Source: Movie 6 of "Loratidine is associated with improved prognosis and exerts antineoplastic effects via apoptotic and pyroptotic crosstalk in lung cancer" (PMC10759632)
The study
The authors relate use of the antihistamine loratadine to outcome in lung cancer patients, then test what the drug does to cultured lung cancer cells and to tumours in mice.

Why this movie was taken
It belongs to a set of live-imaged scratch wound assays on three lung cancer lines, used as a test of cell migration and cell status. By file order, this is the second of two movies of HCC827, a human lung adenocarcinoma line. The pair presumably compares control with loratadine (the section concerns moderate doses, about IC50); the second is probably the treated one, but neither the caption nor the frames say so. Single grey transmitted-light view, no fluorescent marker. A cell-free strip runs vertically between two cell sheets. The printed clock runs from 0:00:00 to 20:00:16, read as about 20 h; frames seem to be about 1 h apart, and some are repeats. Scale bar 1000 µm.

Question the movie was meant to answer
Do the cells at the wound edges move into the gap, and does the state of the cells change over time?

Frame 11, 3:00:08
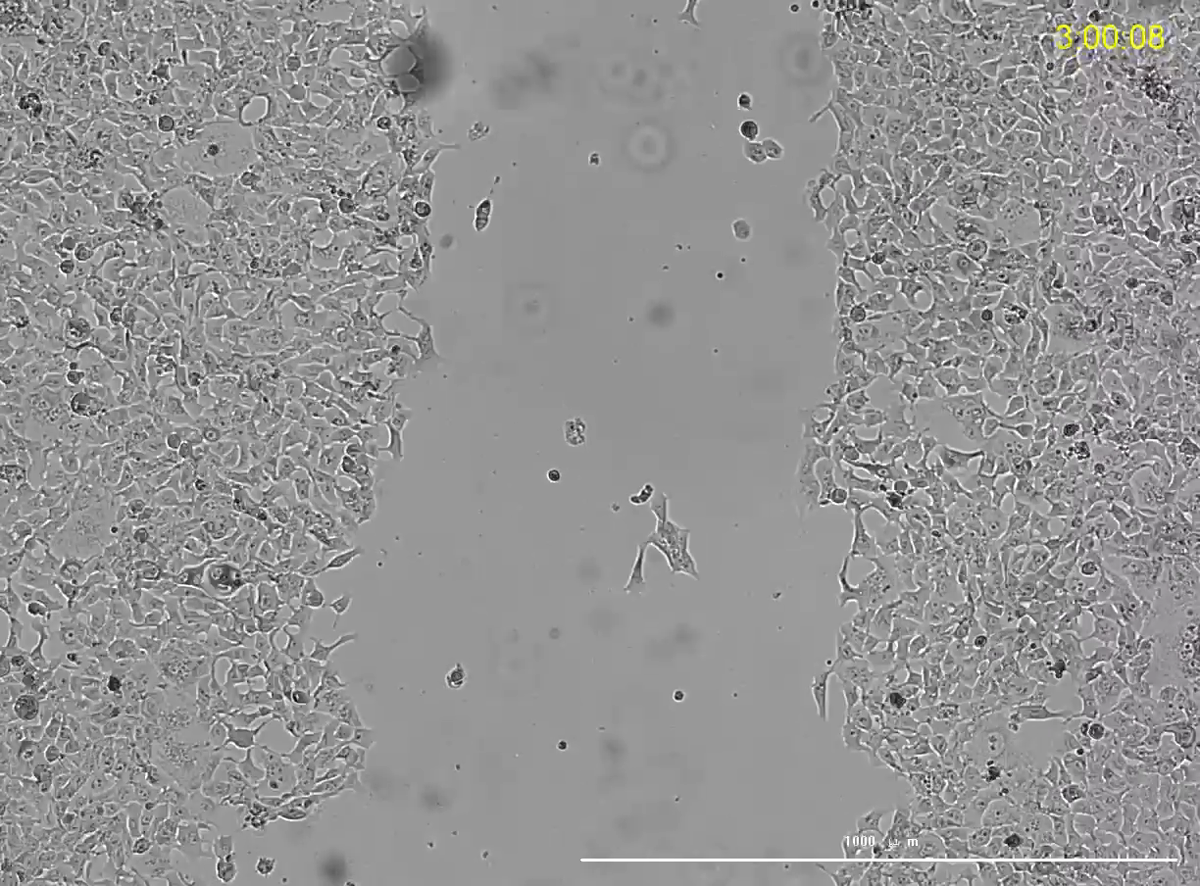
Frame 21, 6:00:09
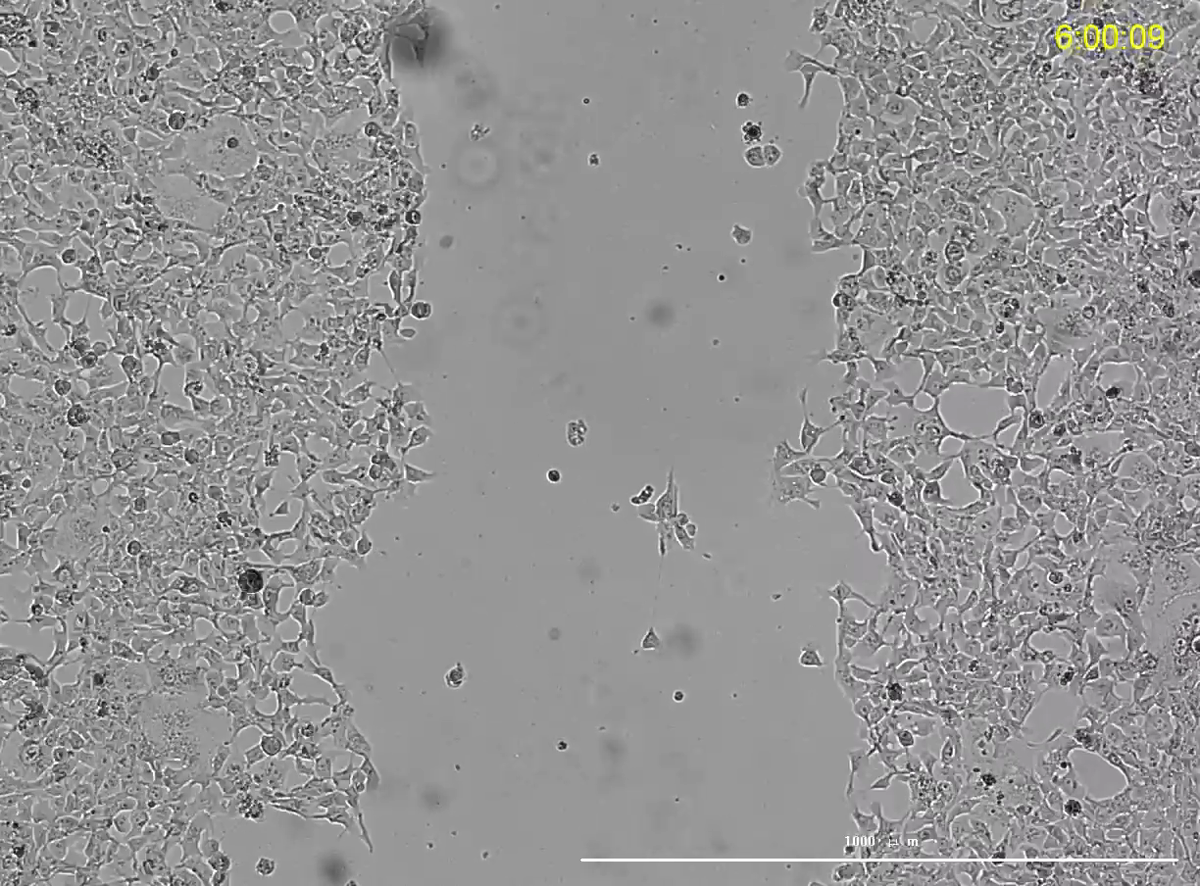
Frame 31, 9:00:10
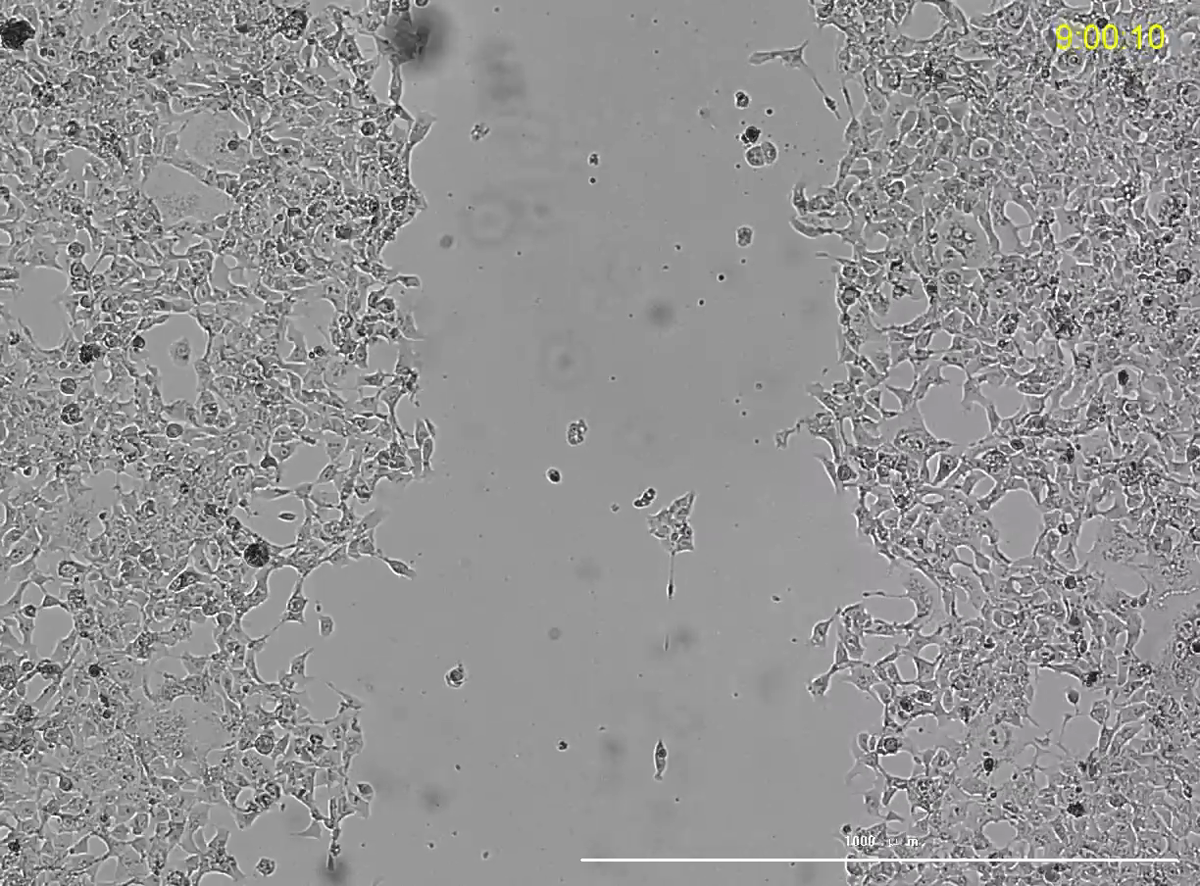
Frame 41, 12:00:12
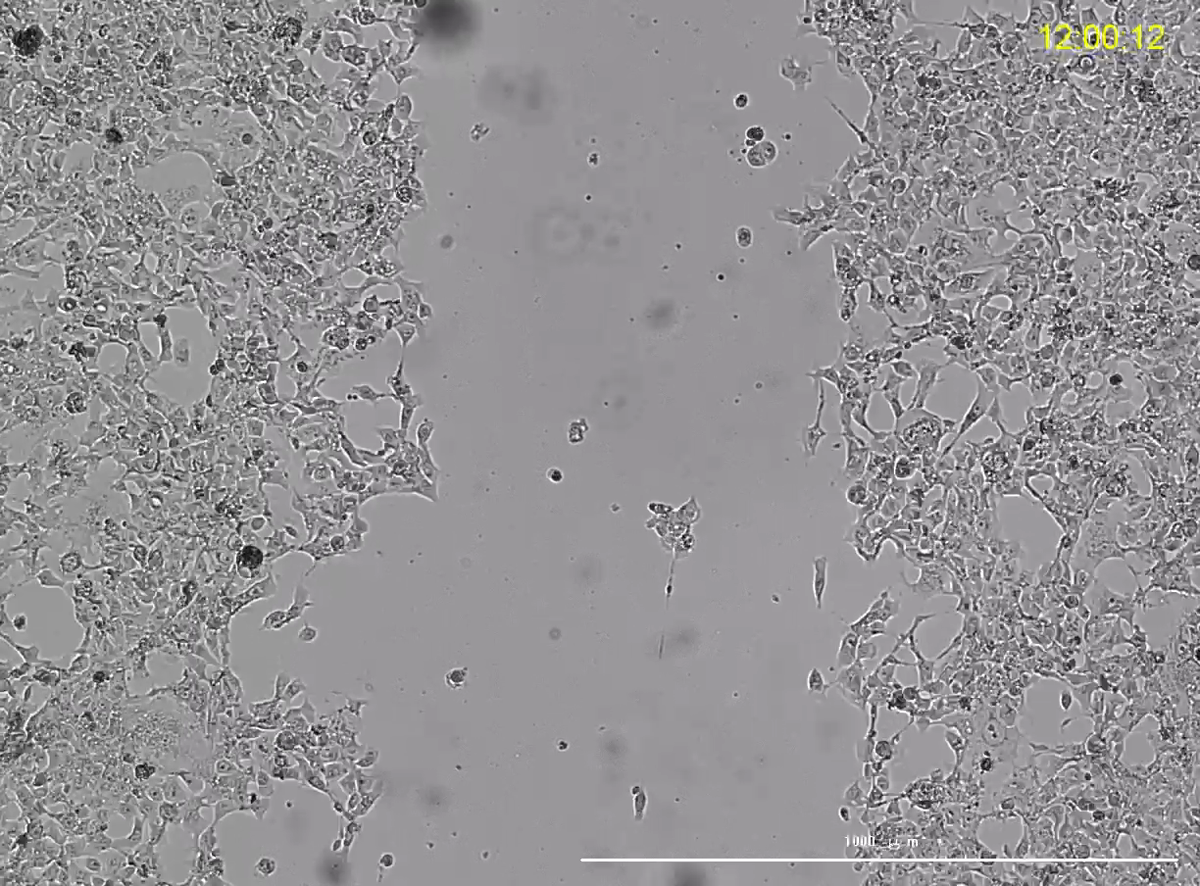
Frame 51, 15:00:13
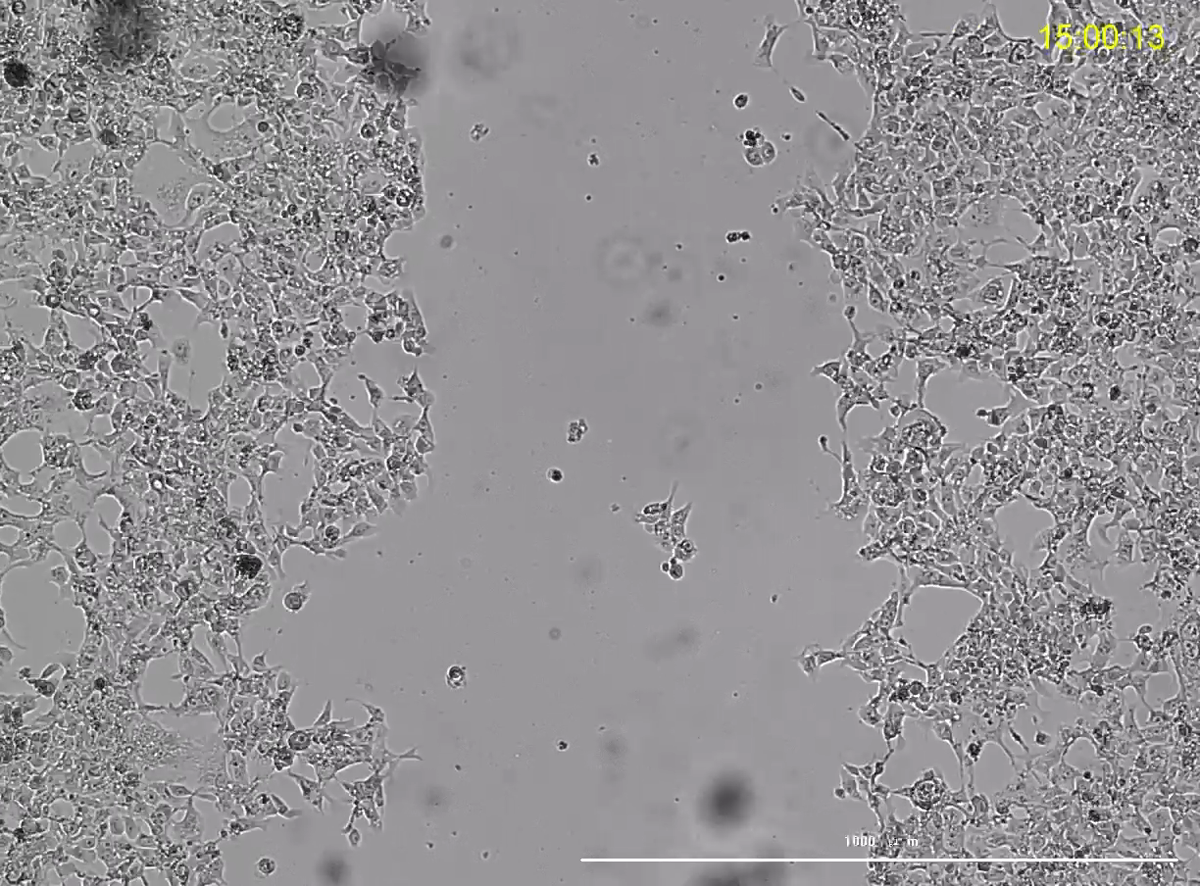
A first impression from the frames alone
Sheets rupture inside while their wound fronts stay nearly pinned, like tissue dewetting. Seen: after about 3 h the mid-height gap stays near 0.7 mm, yet holes open, merge and break through behind the fronts while cells gather into dense clumps and struts. If contraction simply won everywhere, the free edge should also recoil as a whole. It mostly does not, and thin arcades of cells at the edge remain while the tissue behind them opens. Inference: front cells keep stronger traction than interior cells, so tension between a gripping front and a contracting interior tears the sheet from within. Cell loss inside the sheet could give a similar picture.

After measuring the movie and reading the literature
Drug-treated cell sheet opens holes behind stalled edges
In one treated well of HCC827 lung cancer cells (1 of 1, against 0 of 1 paired control), the sheet advances for about three hours, stalls, and then breaks into holes and clumps while four of six measured edge segments stay within about 40 micrometres; whether cells contract, are lost or both is untested.

Limits first. This is one treated well and one control. The tests that would separate contraction, unequal grip and cell loss (nuclear count, traction, myosin inhibition, a replicate) cannot be run on these files.

What is seen. The second HCC827 movie begins with two nearly continuous sheets. For about three hours the edges move in (64-72 um per side at mid-height) and most gaps inside the sheets close. Then the edge stalls: over the next 17 hours four of six segments change by 41 um or less. The lower left recoils, by 94 um from its furthest point, when holes break through, and the upper right appears to advance on thin strands. Meanwhile cell-free area rises from 0.2 to 13.8% on the left and 2.1 to 8.6% on the right; thin strands of cells bridge holes of up to 18,000-20,000 um2. The first reader's description holds against drift, repeated frames and thresholds.

Control. The paired movie closes most of its gap with practically no interior holes. Fig. 2J shows the broken sheet in the loratadine row. By eye, treated A549 and PC9 cells (two of two) stall and round up, without tearing.

Mechanism, untested. A gripping front against a contracting interior predicts holes concentrated behind both fronts. On the right this is clear (25% void at 100-150 um, 2% beyond 400 um). On the left it is not (15 against 18%), although fixed bands give a mild excess near the edge. Motion is outward around 11 of 15 holes, mean 0.59 um/h: above dense random places (0.02), not above the control at the same places (0.80), and poorly sampled. It neither proves nor refutes tension. Remaining tissue grows darker and coarser, unlike the control. An isolated island compacts in outline but does not shrink steadily, which counts against simple shrinkage of each cell.

My reading, at about 60%, is toxic retraction: cells stop migrating, round, clump and partly detach, and the sheet opens where coverage is weak. Whole-sheet contraction is a serious rival (about 22%); a specially gripping front is less likely (about 13%).

In print. The paper pictures the broken sheet but neither names nor measures it. Holes followed by retraction into clusters are established in smooth muscle sheets, with blebbistatin tests. What is left is a further single case. In this well, wound-edge position alone would not report the loss of cover inside the sheets.

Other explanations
(a) First reader's reading, front cells grip harder and a contracting interior tears from within: about 13%. Needs traction data; none. For: edge arcades; right sheet 25% void at 100-150 um against 2-3% beyond 300 um; mild left excess in the fixed x-bands; outward motion at 11 of 15 holes. Against: left sheet has as much void at 400-550 um (18%) as near the front (15%); 1 of 6 edge segments recoils strongly; low overall tissue motion.
(b) Contraction of the whole sheet with uniform adhesion, ordinary active dewetting with a friction-pinned edge: about 22%. For: struts, concave holes, clumps, and mean radial speed 0.59 +/- 0.28 (SEM) um/h around 15 holes, about two SEM above zero and above the mean for dense centres (0.02; SD of single centres 0.81). Against: any-place centres average 0.18 (SD 0.89), the control at the same centres gives 0.80, and in hole-growing intervals only 9 of 15 are outward. Only about 24-51% of windows matched in the main movie, favouring stationary tissue, so the flow test is inconclusive both ways. It overlaps with the best account.
(c) Reopening of thin places seen at t0: a contributor, not an alternative; 5 of 15 final holes overlie a frame 1 void, 10 of 15 do not.
(d) Imaging artefact: about 2%; drift, repeats, thresholds and control checked.
(e) Starting difference between wells: about 3%; treated 5.3/10.2% void at t0 against control 1.7/3.0%, but mostly closed by 3 h. With one well each this cannot be excluded.

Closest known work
Nearest, opened: PMC10008632. Contractility opens holes in a flat smooth muscle sheet, cells retract into clusters; modelled as brittle fracture, then active dewetting; blebbistatin suppresses it. Same: holes, retraction, clumps on a hard substrate. Different: other cell type, no drug, no wound edge, and flow and inhibitor tests missing here. Left as new: only that in one drug-treated HCC827 well the wound edge mostly stays while the sheet behind it opens.
PMC8230121 (opened): live scratch assay where a keratinocyte edge retracts with integrin beta1 relocalisation; there the edge recoils.
PMC13469578 (opened): model of spontaneous holes in monolayers from defect stress; no wound or drug.
PMC4972561 (opened): antihistamines of this class kill lung cancer cells with lysosomal leakage; no sheet mechanics in the passages read.
PMC11525174 (not opened): rupture strength of monolayers.
No match for loratadine plus sheet tearing in nine searches, limited to open papers' titles and abstracts. Classic monolayer dewetting papers are known here only through the citations in PMC10008632.

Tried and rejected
Wide-window segmentation swallowed hole borders and was replaced. A longest-gap front gave jumps (frame 18), replaced by a smoothed median front. One drift run failed on a software argument and was repeated. Flow around holes: correction to my earlier wording, it was not equal to random dense places (11 of 15 outward, mean about two SEM above), but it did not exceed the control and was poorly sampled, so inconclusive. The island test was ambiguous. Cells were not counted: unlabelled, crowded clumps do not allow it. Stalling in treated A549 and PC9 was not measured.

